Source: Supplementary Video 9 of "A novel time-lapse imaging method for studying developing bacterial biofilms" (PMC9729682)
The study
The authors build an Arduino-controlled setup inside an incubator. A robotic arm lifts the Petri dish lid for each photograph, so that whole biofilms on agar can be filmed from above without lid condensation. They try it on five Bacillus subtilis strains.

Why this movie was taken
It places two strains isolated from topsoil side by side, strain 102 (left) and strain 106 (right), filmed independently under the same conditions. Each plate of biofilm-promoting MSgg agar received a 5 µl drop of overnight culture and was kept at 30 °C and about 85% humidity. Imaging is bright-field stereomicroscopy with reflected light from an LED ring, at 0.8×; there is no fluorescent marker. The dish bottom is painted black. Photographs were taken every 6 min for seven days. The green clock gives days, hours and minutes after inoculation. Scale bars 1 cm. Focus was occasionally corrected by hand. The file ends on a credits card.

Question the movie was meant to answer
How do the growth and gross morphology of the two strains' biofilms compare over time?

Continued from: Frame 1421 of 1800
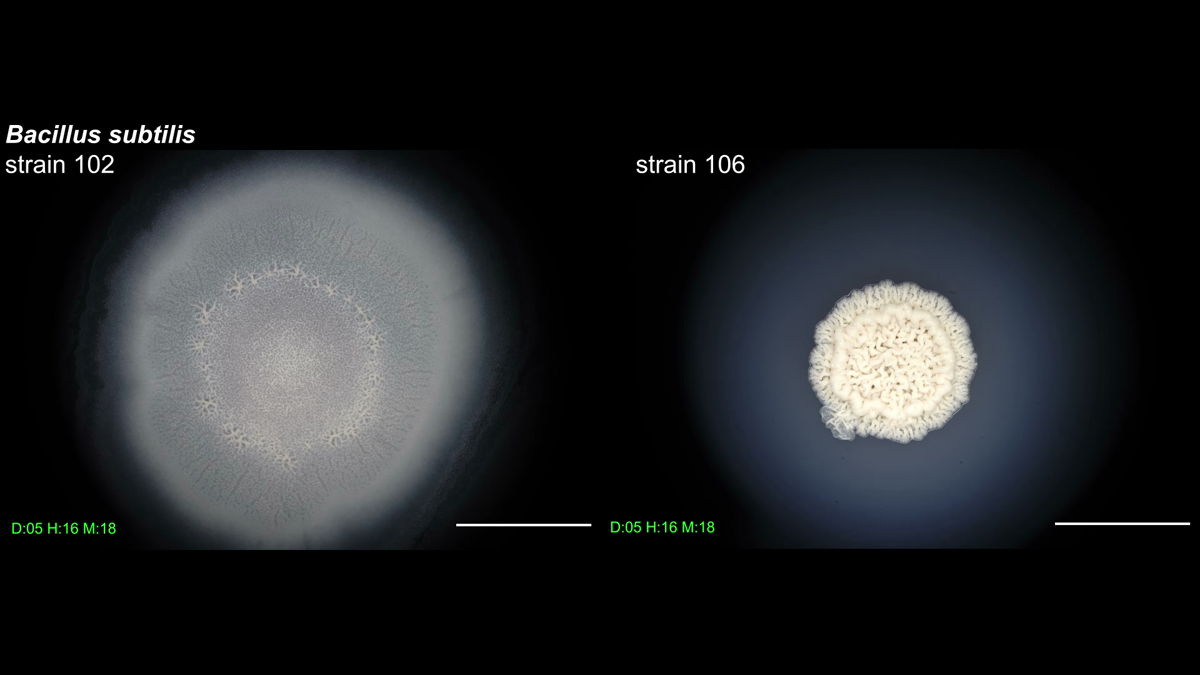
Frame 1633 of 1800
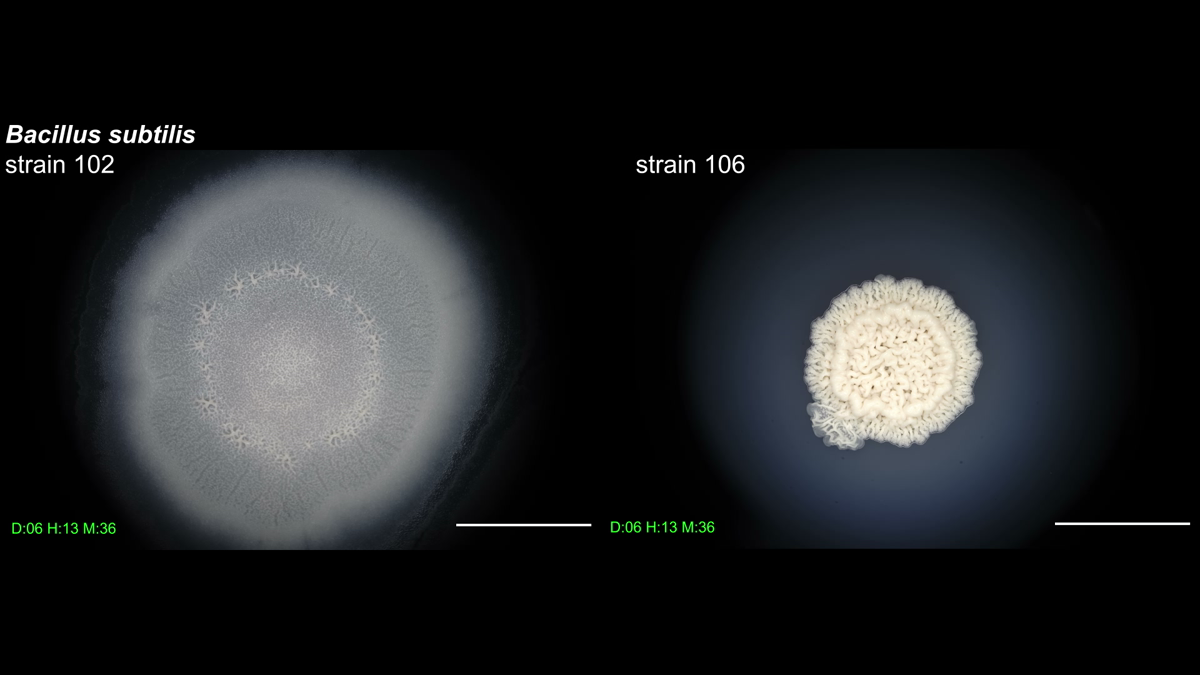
Strain 106's odd sector now outgrows the rest of the rim, which strengthens the idea of a heritable variant. Over 21 h the thin lobe expands steadily from about 3.3 to 5.2 mm across and fans out sideways, its front advancing roughly two to three times faster than the neighbouring collar. It stays translucent and keeps a sharp border with the opaque biofilm beside it. A wet patch or passive detachment would not readily give such sustained growth, although only isolating and sequencing cells could prove a mutation. Its narrow, sharp folds suggest a thinner but still cohesive sheet, perhaps with fewer cells or spores.

The ordinary rim also keeps growing, widening the main body from about 12.2 to 12.8 mm, so its cells probably still reach usable nutrients. Inside, the ridges, pits and thick band barely change.

Strain 102's ring and central mesh hold their positions, but its margin is changing. The outer boundary of the dense layer breaks into bright grains, about four times denser than before at 13–14 mm from the centre, while the dim band outside it broadens inward. Thinning or lysis between surviving patches, drying, or clumps of fresh growth could explain this; agar dimming behind a thin film may account for part of the darkening.

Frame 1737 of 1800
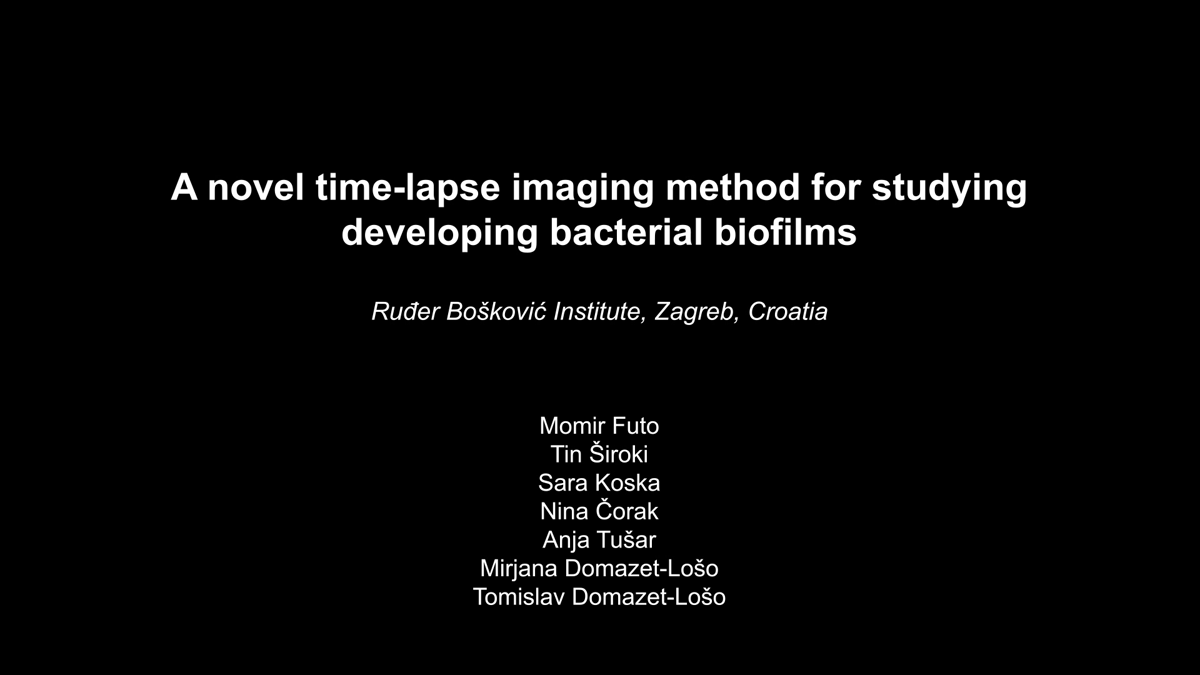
Both biofilms are still changing when the record ends, and strain 106 is still growing. In the last 10 h before the credits replace the plates, its translucent lobe widens from about 5.2 to 6.1 mm and advances by about 0.5 mm, three to four times as far as the collar beside it. This fits the suspected variant, without proving it. The ordinary body gains about 0.3 mm in width, the same 0.03 mm per hour it has kept for three days. NCIB 3610 instead stops expanding after two to three days, an arrest linked to pulcherrimin and iron shortage (PMC6613138); 106 seems to escape it, for reasons not shown here. Central ridges and pits stay in place. Strain 102's ring, mesh and softened creases hold, its dim outer front shows no clear advance, and the grains along its dense margin keep multiplying.

Over the week, 102 became a broad, thin sheet about 34 mm wide, whereas 106 stayed compact at about 13 mm, thick and coarsely folded. Different balances of surface spreading and matrix accumulation could explain this, probably involving surfactin, motility and matrix regulation, though none was measured. 102's larger founding drop seems too small a difference to explain the architectures. One plate per strain cannot show how repeatable they are.

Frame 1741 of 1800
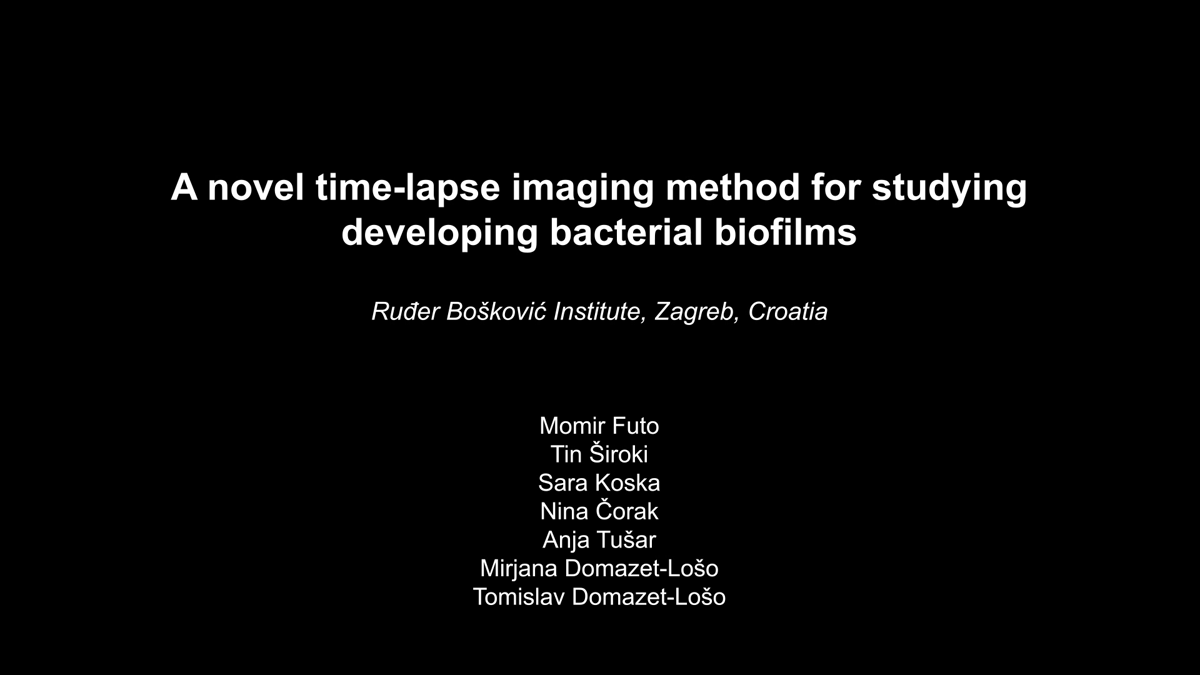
Neither biofilm can be followed any further: the credits card fills both frames, so this interval carries no biological information, and no growth, arrest or death should be read into it. The last visible state of the two strains therefore stands as the end point: 102 a broad, thin sheet with a fixed ring and fine mesh, 106 a compact, thick, coarsely folded biofilm with one translucent lobe still advancing at its rim.

That end is set by the recording, not by the bacteria. Strain 106's lobe was still growing when last seen, so its community had probably not exhausted its nutrients, whereas 102's dim front leaves its final growth state open. Whether the lobe is a heritable variant, and how far either strain had sporulated, would need cells sampled from the plates.

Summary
Both biofilms probably grow as matrix-bound sheets: spreading occurs at the edge, while growth in the confined interior buckles the sheet into folds. Strain 102 first brightened on its drop area, then sent out branches from about 4.5–5 h that stalled at 12.5–13 mm by 7 h and filled in; the edge reached 20 mm by 22 h. From 25 h, thickened sites rose on a ring about 13 mm across, which stayed fixed as the edge reached 25 mm at 41 h, 32 mm by 84 h and about 34 mm by 105 h. A fine mesh matured outward to about 11 mm from the centre. From about 60 h, first inside and later outside the ring, relief softened until about 120 h; the thin margin then turned grainy.

Strain 106 thickened in place, staying near 4 mm until 11 h, then widened to 9 mm by 41 h as radial folds formed. These became a labyrinth by 62 h, and rim lobes merged into a pleated collar by 84 h. The interior then changed little while the rim grew steadily, about 0.03 mm per hour in width, to about 13 mm at seven days. From about 106 h a translucent sector outgrew its neighbours. Surfactin, motility and matrix differences are plausible causes, but were not measured.

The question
The movie answers clearly for these two plates, but only partly for the strains, because each has one replicate; three replicate plates of another strain, 108, do resemble each other in the same study. Strain 102 spread faster and farther as a thin sheet with a ring and fine mesh; strain 106 expanded slowly as a compact, opaque, coarsely folded biofilm. At 41 h they measured about 25 and 9 mm (frame 469). By frames 993 and 1421, 102's layout was set although its relief was fading, while 106 still grew at its pleated rim and did so to the end. Frame 57 shows unequal founding drops, about 6–7 and 4 mm, which may contribute to size but hardly explain the architectures. Dim lighting leaves 102's final spread uncertain, and frames 1737 and 1741 are only credits.

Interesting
Strain 106's translucent sector emerges at about 106–115 h and is roughly 3.3 mm wide in frame 1421, 5.2 mm by 158 h and 6.1 mm at the end, its front outpacing the neighbouring rim two- to fourfold. It could be a mutant clone altered in matrix, sporulation or cell density; edge outgrowths in other B. subtilis colonies carried mutations in motility and biofilm regulators (PMC13228054). I am moderately confident it is heritable; restreaking, sequencing and spore counts from lobe and neighbouring rim would test this.

Strain 102's fixed ring lies close to where its early branches stalled, shares their off-centre outline, and its individual sites persist through frames 469, 993 and 1421. Early spreading may leave a lasting template for thickening. The persistence is clear, the cause a guess. Vary drop size or surfactin production and ask whether the ring follows the stalled branches.

Strain 102's relief softens smoothly from about 60 to 120 h, and refocusing explains only a small part. Later its dense margin breaks into bright grains (frames 1421 and 1633). Filling by cells or liquid, or matrix breakdown, could explain the softening, and lysis, drying or clumped regrowth the grains; I am fairly sure of both changes, unsure why. Timed height profiling, cross-sections and matrix and viability staining would separate these.

Strain 106 shows no growth arrest in seven days, whereas NCIB 3610 stops after two to three through pulcherrimin-linked iron shortage (PMC6613138). I am confident of the steady growth; measuring pulcherrimin and free iron at its edge would test why.

